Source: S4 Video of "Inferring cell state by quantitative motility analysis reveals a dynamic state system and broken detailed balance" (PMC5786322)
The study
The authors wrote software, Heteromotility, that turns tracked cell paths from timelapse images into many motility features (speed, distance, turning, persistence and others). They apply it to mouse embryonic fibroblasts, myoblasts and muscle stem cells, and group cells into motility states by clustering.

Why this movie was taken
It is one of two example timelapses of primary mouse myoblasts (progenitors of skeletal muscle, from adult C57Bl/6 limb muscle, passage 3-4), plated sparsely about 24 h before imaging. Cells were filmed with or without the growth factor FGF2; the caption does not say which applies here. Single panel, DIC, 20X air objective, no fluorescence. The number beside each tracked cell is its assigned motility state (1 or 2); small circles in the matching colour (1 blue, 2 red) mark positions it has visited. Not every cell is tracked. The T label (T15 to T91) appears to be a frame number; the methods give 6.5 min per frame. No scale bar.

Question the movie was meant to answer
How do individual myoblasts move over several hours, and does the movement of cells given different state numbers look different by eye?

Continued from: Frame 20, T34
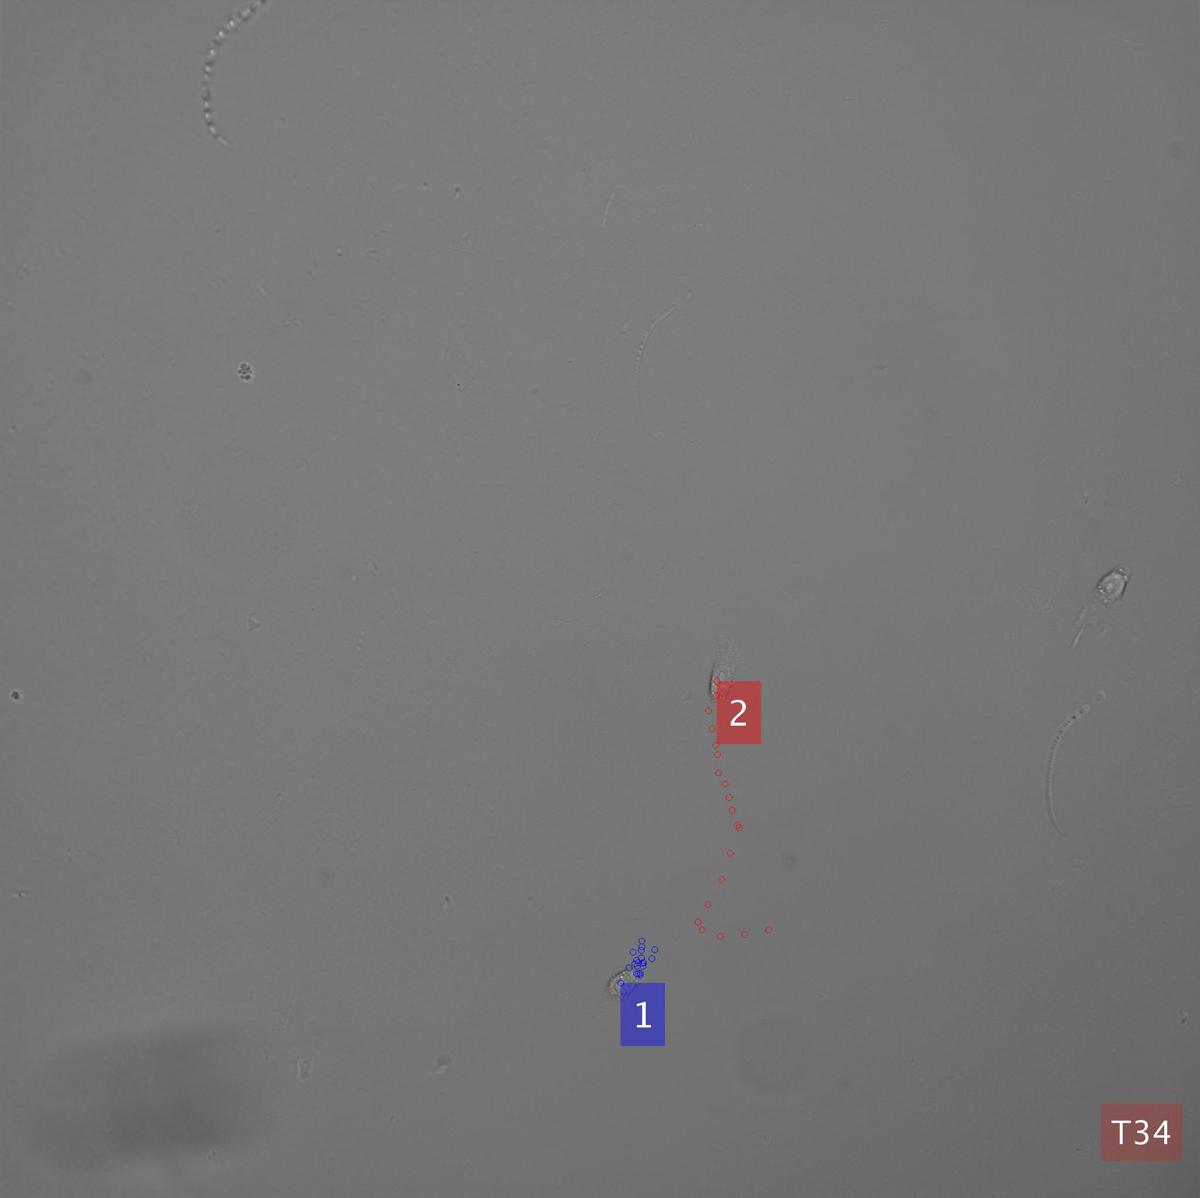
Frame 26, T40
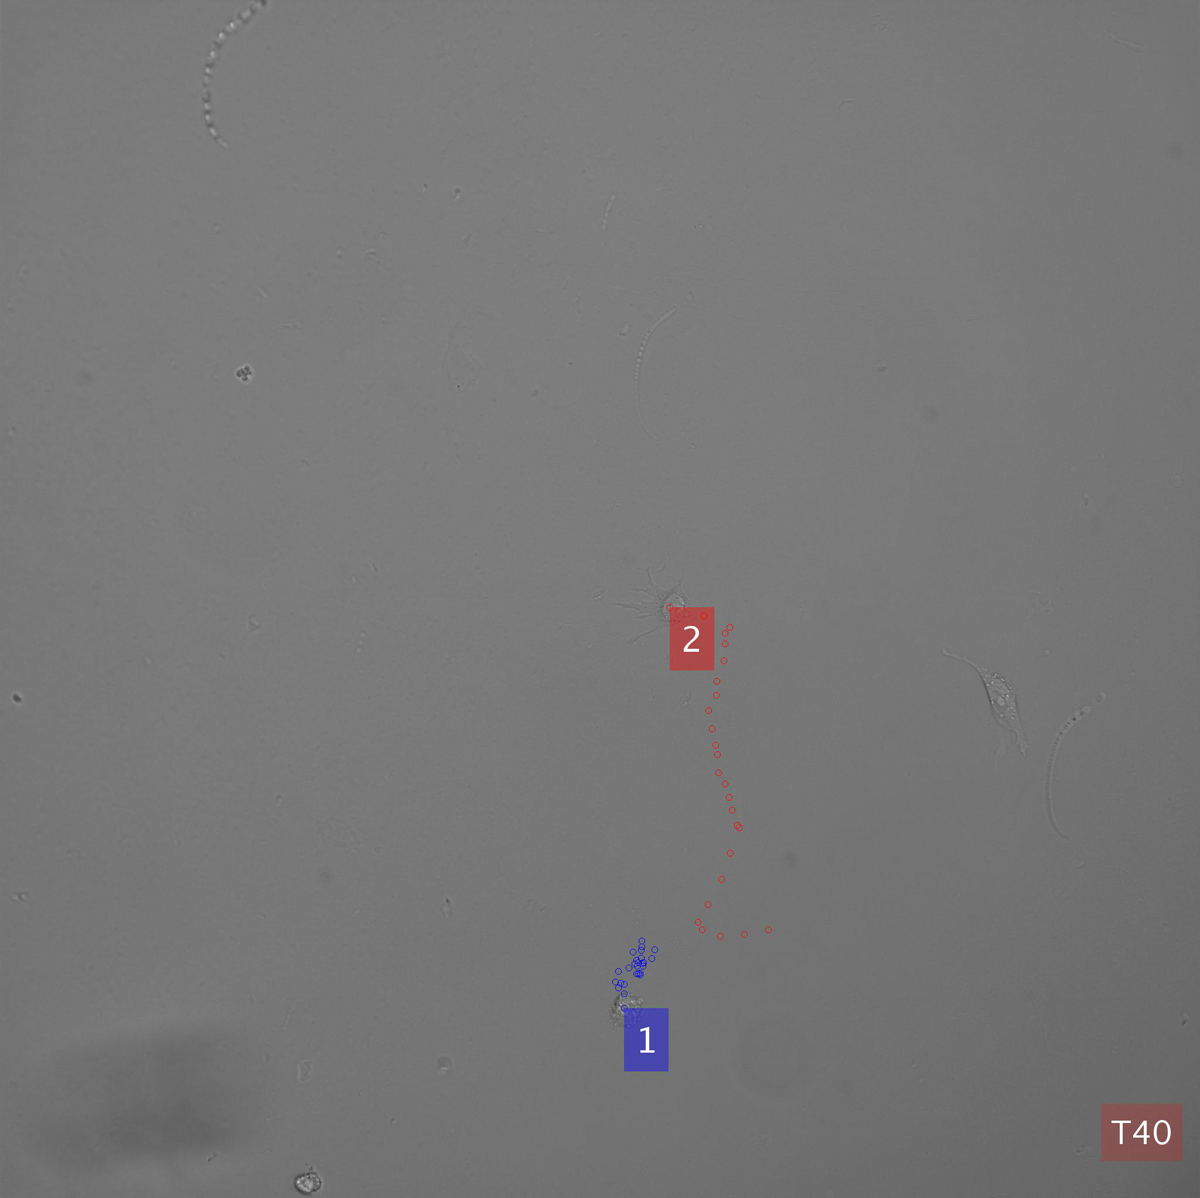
The state 2 myoblast ends its long run by building a new front to one side, then turning almost at right angles. Its steps shorten through T38 while long processes lengthen sideways, and the body then swings after them, with its last two steps longer than those of its first run. The body slows before the turn but does not collapse, so actin assembly and adhesion probably shift to the flank before myosin II hauls the body across. No neighbour is near, which favours spontaneous front switching. By T40 the body is rounder behind a fan of fine processes.

The state 1 myoblast's excursion stalls: the body slips back by more than half a diameter by T37, knobbly again, while a thin process reaches out sideways. The body never follows it, and it is gone by T38, a front that probably failed to grip. The cell then creeps over one diameter on a new heading. It does not return to its old cluster, so its polarity is weak and intermittent.

The untracked myoblast keeps travelling, rounding with radiating processes at T37, then stretching into a spindle extended at both ends by T40, leaving its next front undecided. Another round cell appears at the field's edge.

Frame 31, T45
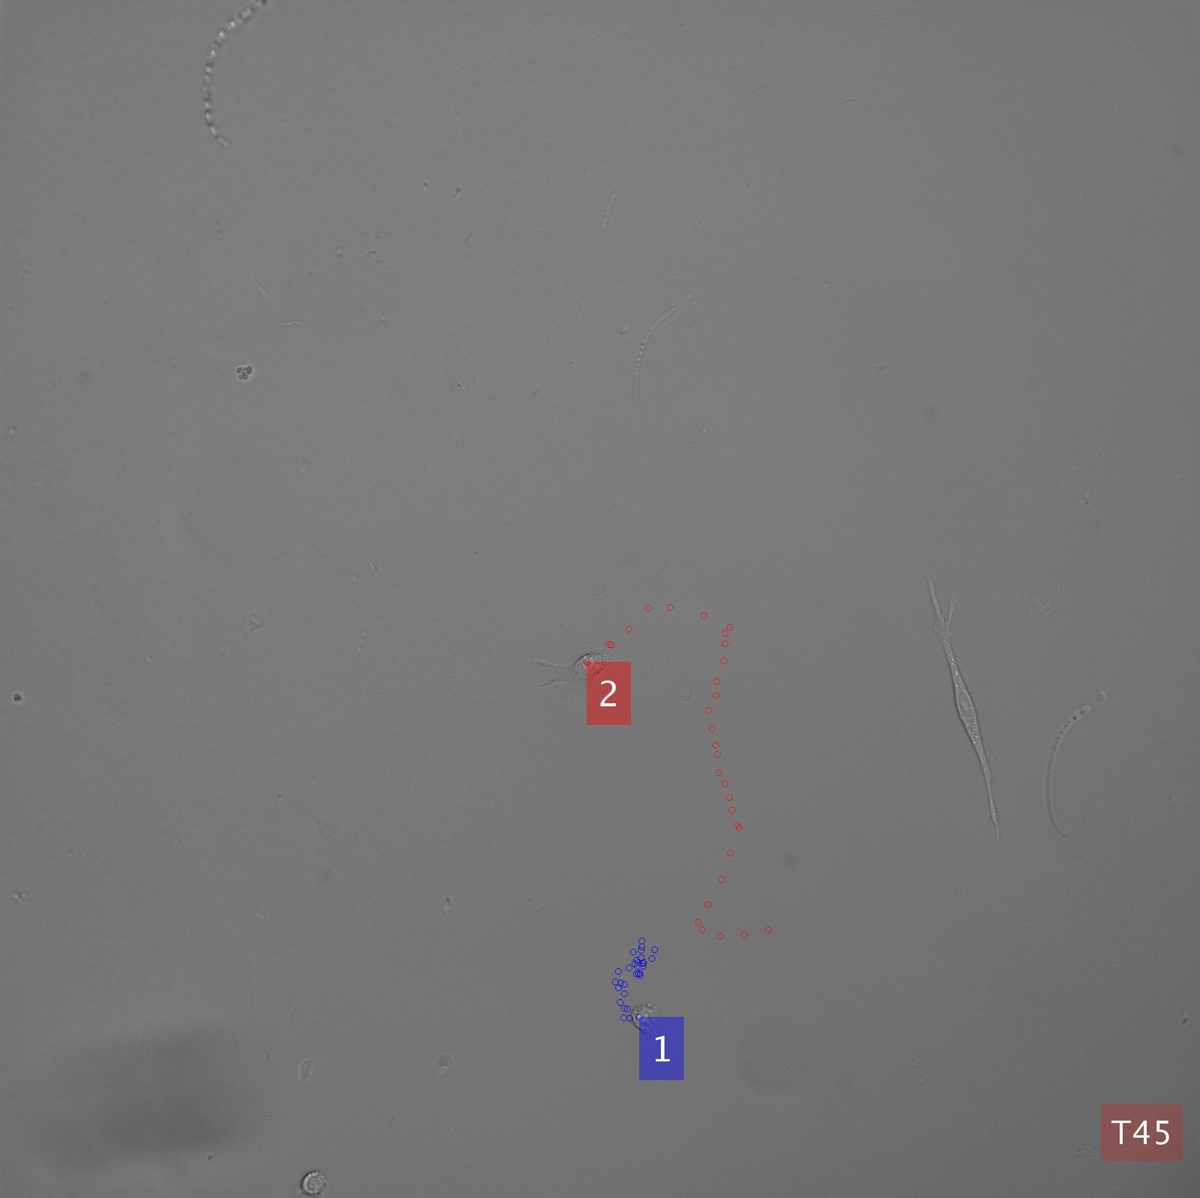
The untracked myoblast is stretching instead of travelling. Its two ends extend in opposite directions until the cell is about twice its T40 length, while its side processes disappear and its body shifts only a little. Both ends are probably gripping the substrate with similar strength, so myosin II tension narrows the cell without freeing either one. A lagging rear could look similar. By T45 one end has forked and the other tapers to a thread, but neither is clearly in charge. A spindle shape alone does not show differentiation.

The state 2 myoblast steers through a curve, bending its path partly back toward its neighbour. Its front fan persists through the turn, so it is probably favouring different processes within one front rather than building a new one. It pauses from T43 to T44, keeping its processes, then takes another long step behind a forked front.

The state 1 myoblast advances slightly, slips back by T43, then creeps sideways by T45, still round and knobbly. This supports weak, intermittent polarity.

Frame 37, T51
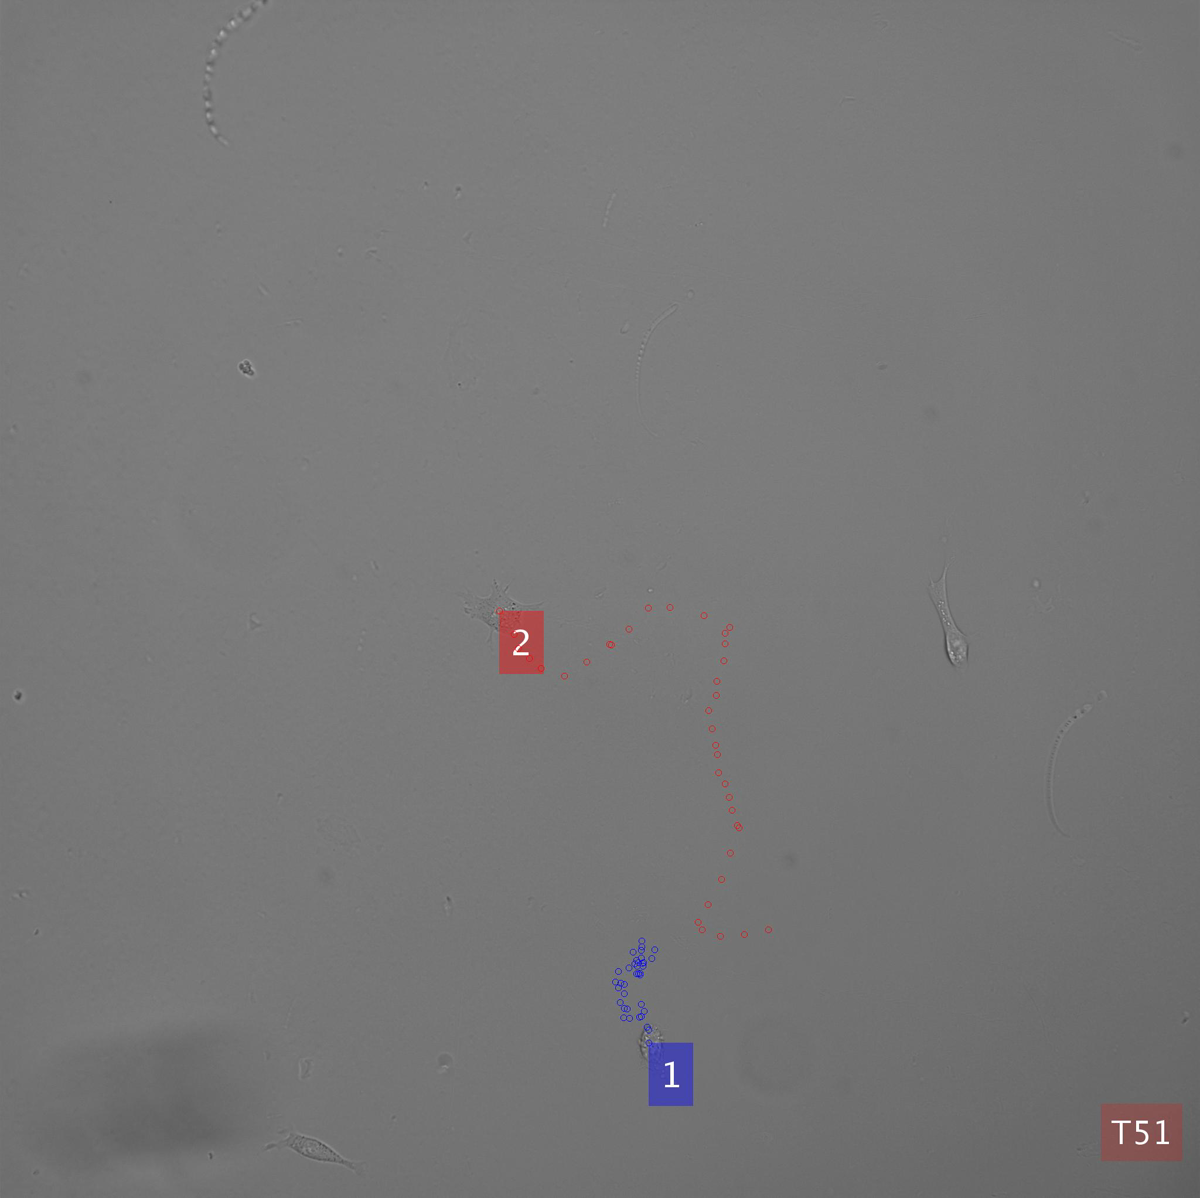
The untracked myoblast settles its tug-of-war: the tapered end lets go and the forked end becomes the front. The cell stays fully stretched through T48, when the tapered tip curls as if losing its hold. Over the next three frames that process collapses into the body, leaving the cell only about a third as long by T51, with a rounded back and the nuclear region pulled forward. The front end meanwhile holds its place. Probably the rear integrin adhesions failed under sustained myosin II tension, so the long spindle was a stalled step in crawling.

The state 2 myoblast curves the other way, swinging away from its neighbour. Its steps are shorter from T48 to T50 while its processes fan toward the new side. At T51 it takes a longer step as the body spreads flat with points all round. Again, protrusion appears to lead the turn.

The state 1 myoblast advances, slips back by T48, then creeps onward, a net gain of about one diameter.

The round cell at the edge moves inward and, between T50 and T51, flattens into a two-ended spindle, probably through rapid new adhesion; no division is seen.

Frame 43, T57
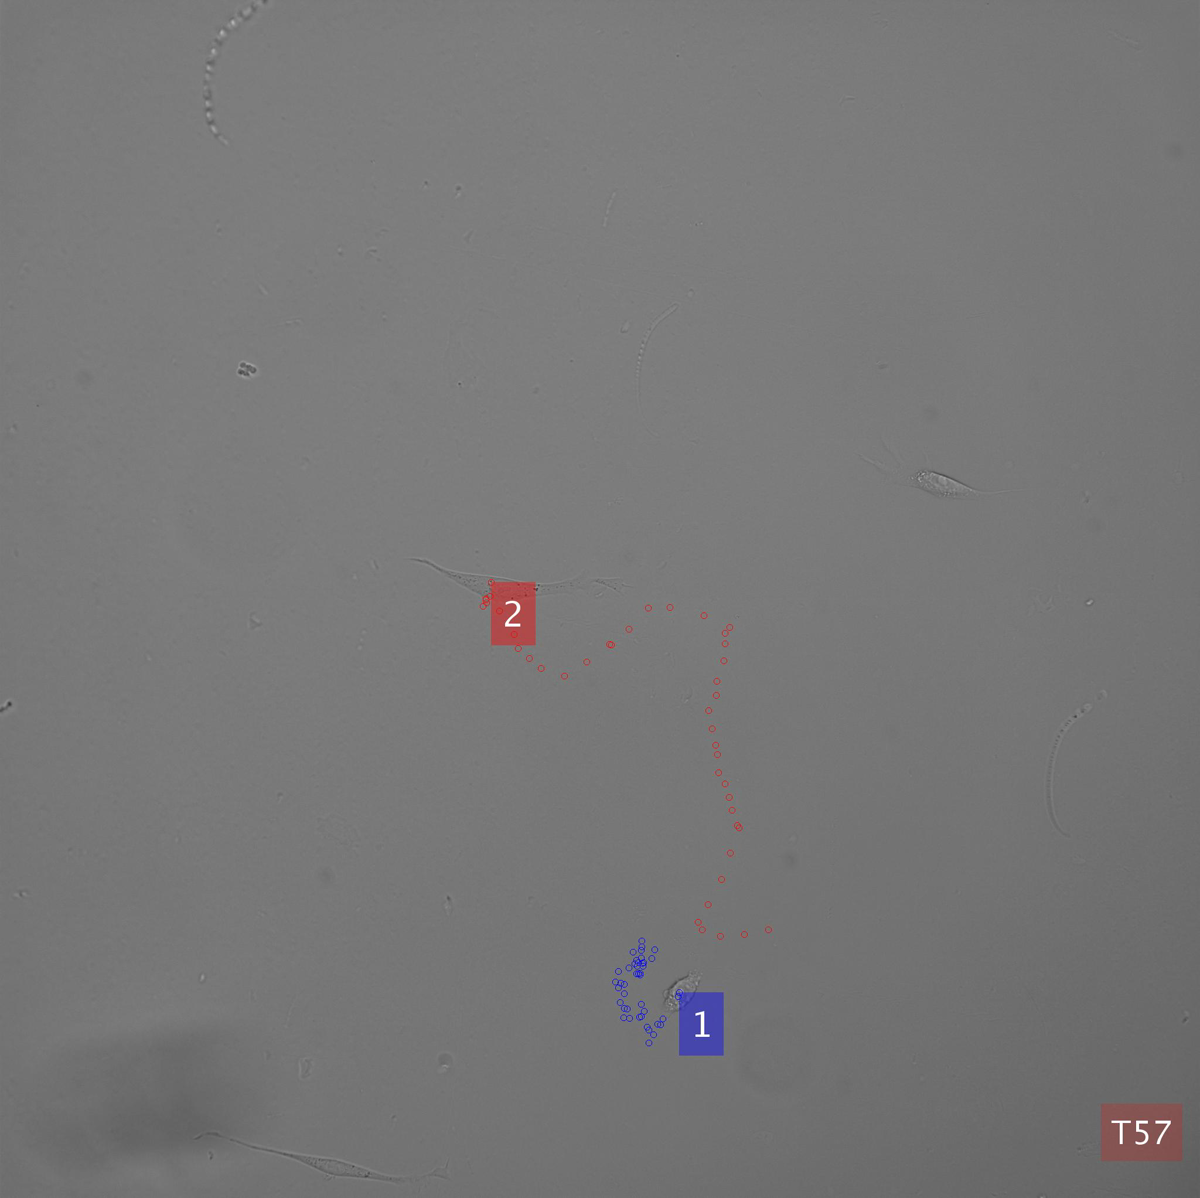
The two tracked myoblasts briefly swap behaviour: the state 2 cell stalls while the state 1 cell makes one of its clearest moves. The state 2 myoblast, spread flat at T51, extends long processes at opposite ends into a thin spindle, while its latest marks bunch together. As in the untracked cell's earlier tug-of-war, both ends probably hold, so myosin II tension stretches the body without moving it.

The state 1 myoblast reverses, elongating toward a pointed end by T54 before its largest step between T55 and T56, about one diameter by itself. By T57 it is flatter and angular, about two diameters from its T51 position, so stronger adhesion probably supports this move. Both cells seem to share the same machinery, differing in how often polarity is maintained.

The untracked myoblast advances the way its fork pointed, confirming that as its front. It rounds up on the way, then by T57 lies across its old path with fine processes ahead. The lower spindle also lengthens more than twofold, with little body travel.

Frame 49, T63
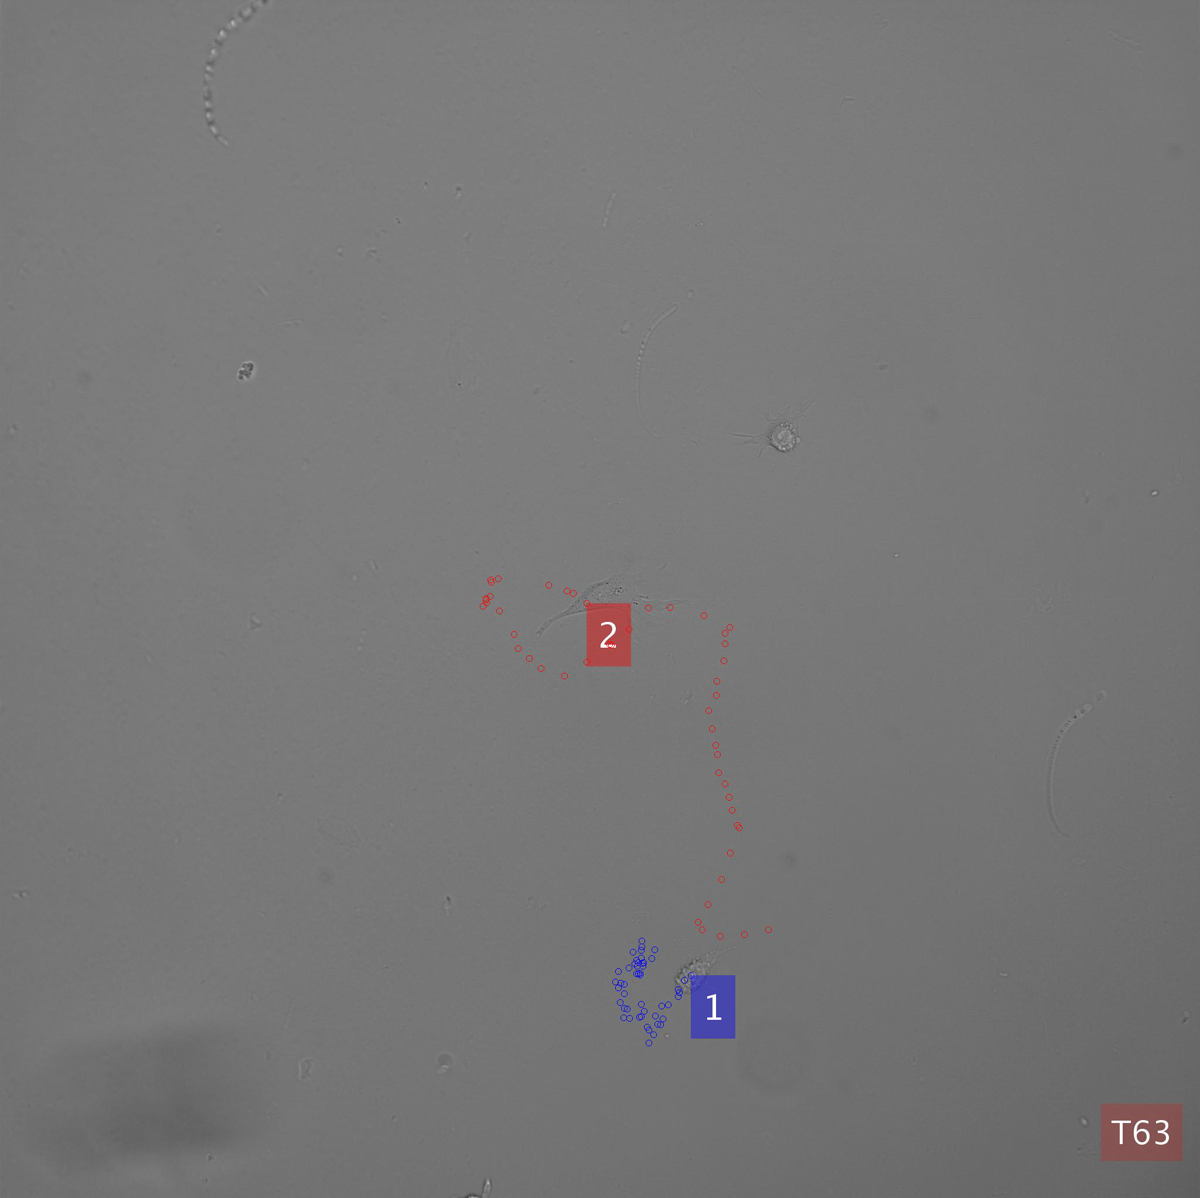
The state 2 myoblast resolves its tug-of-war by letting go of the end that had been leading, and so reverses along its own axis. It stays stretched through T59, then by T60 that end has shortened and the body has jumped toward the opposite, forked end, its longest single step so far. After a slow build-up, so abrupt a move suggests adhesion failure and elastic recoil under myosin II tension. Smaller steps follow, bringing the broader, branched cell back beside its old path. A fast cell can thus lose net displacement by reversing.

The state 1 myoblast slips back about one diameter by T59, then retraces its path and by T63 slightly exceeds its T57 position, knobbly with a fine process ahead. T57's clear move was therefore not stable polarisation, although the renewed heading hints that some directional bias survived.

The untracked myoblast travels steadily while alternating between round and elongated, its processes reaching ahead at T63, so rounding alone does not mean stalling. The lower spindle leaves most of the field.

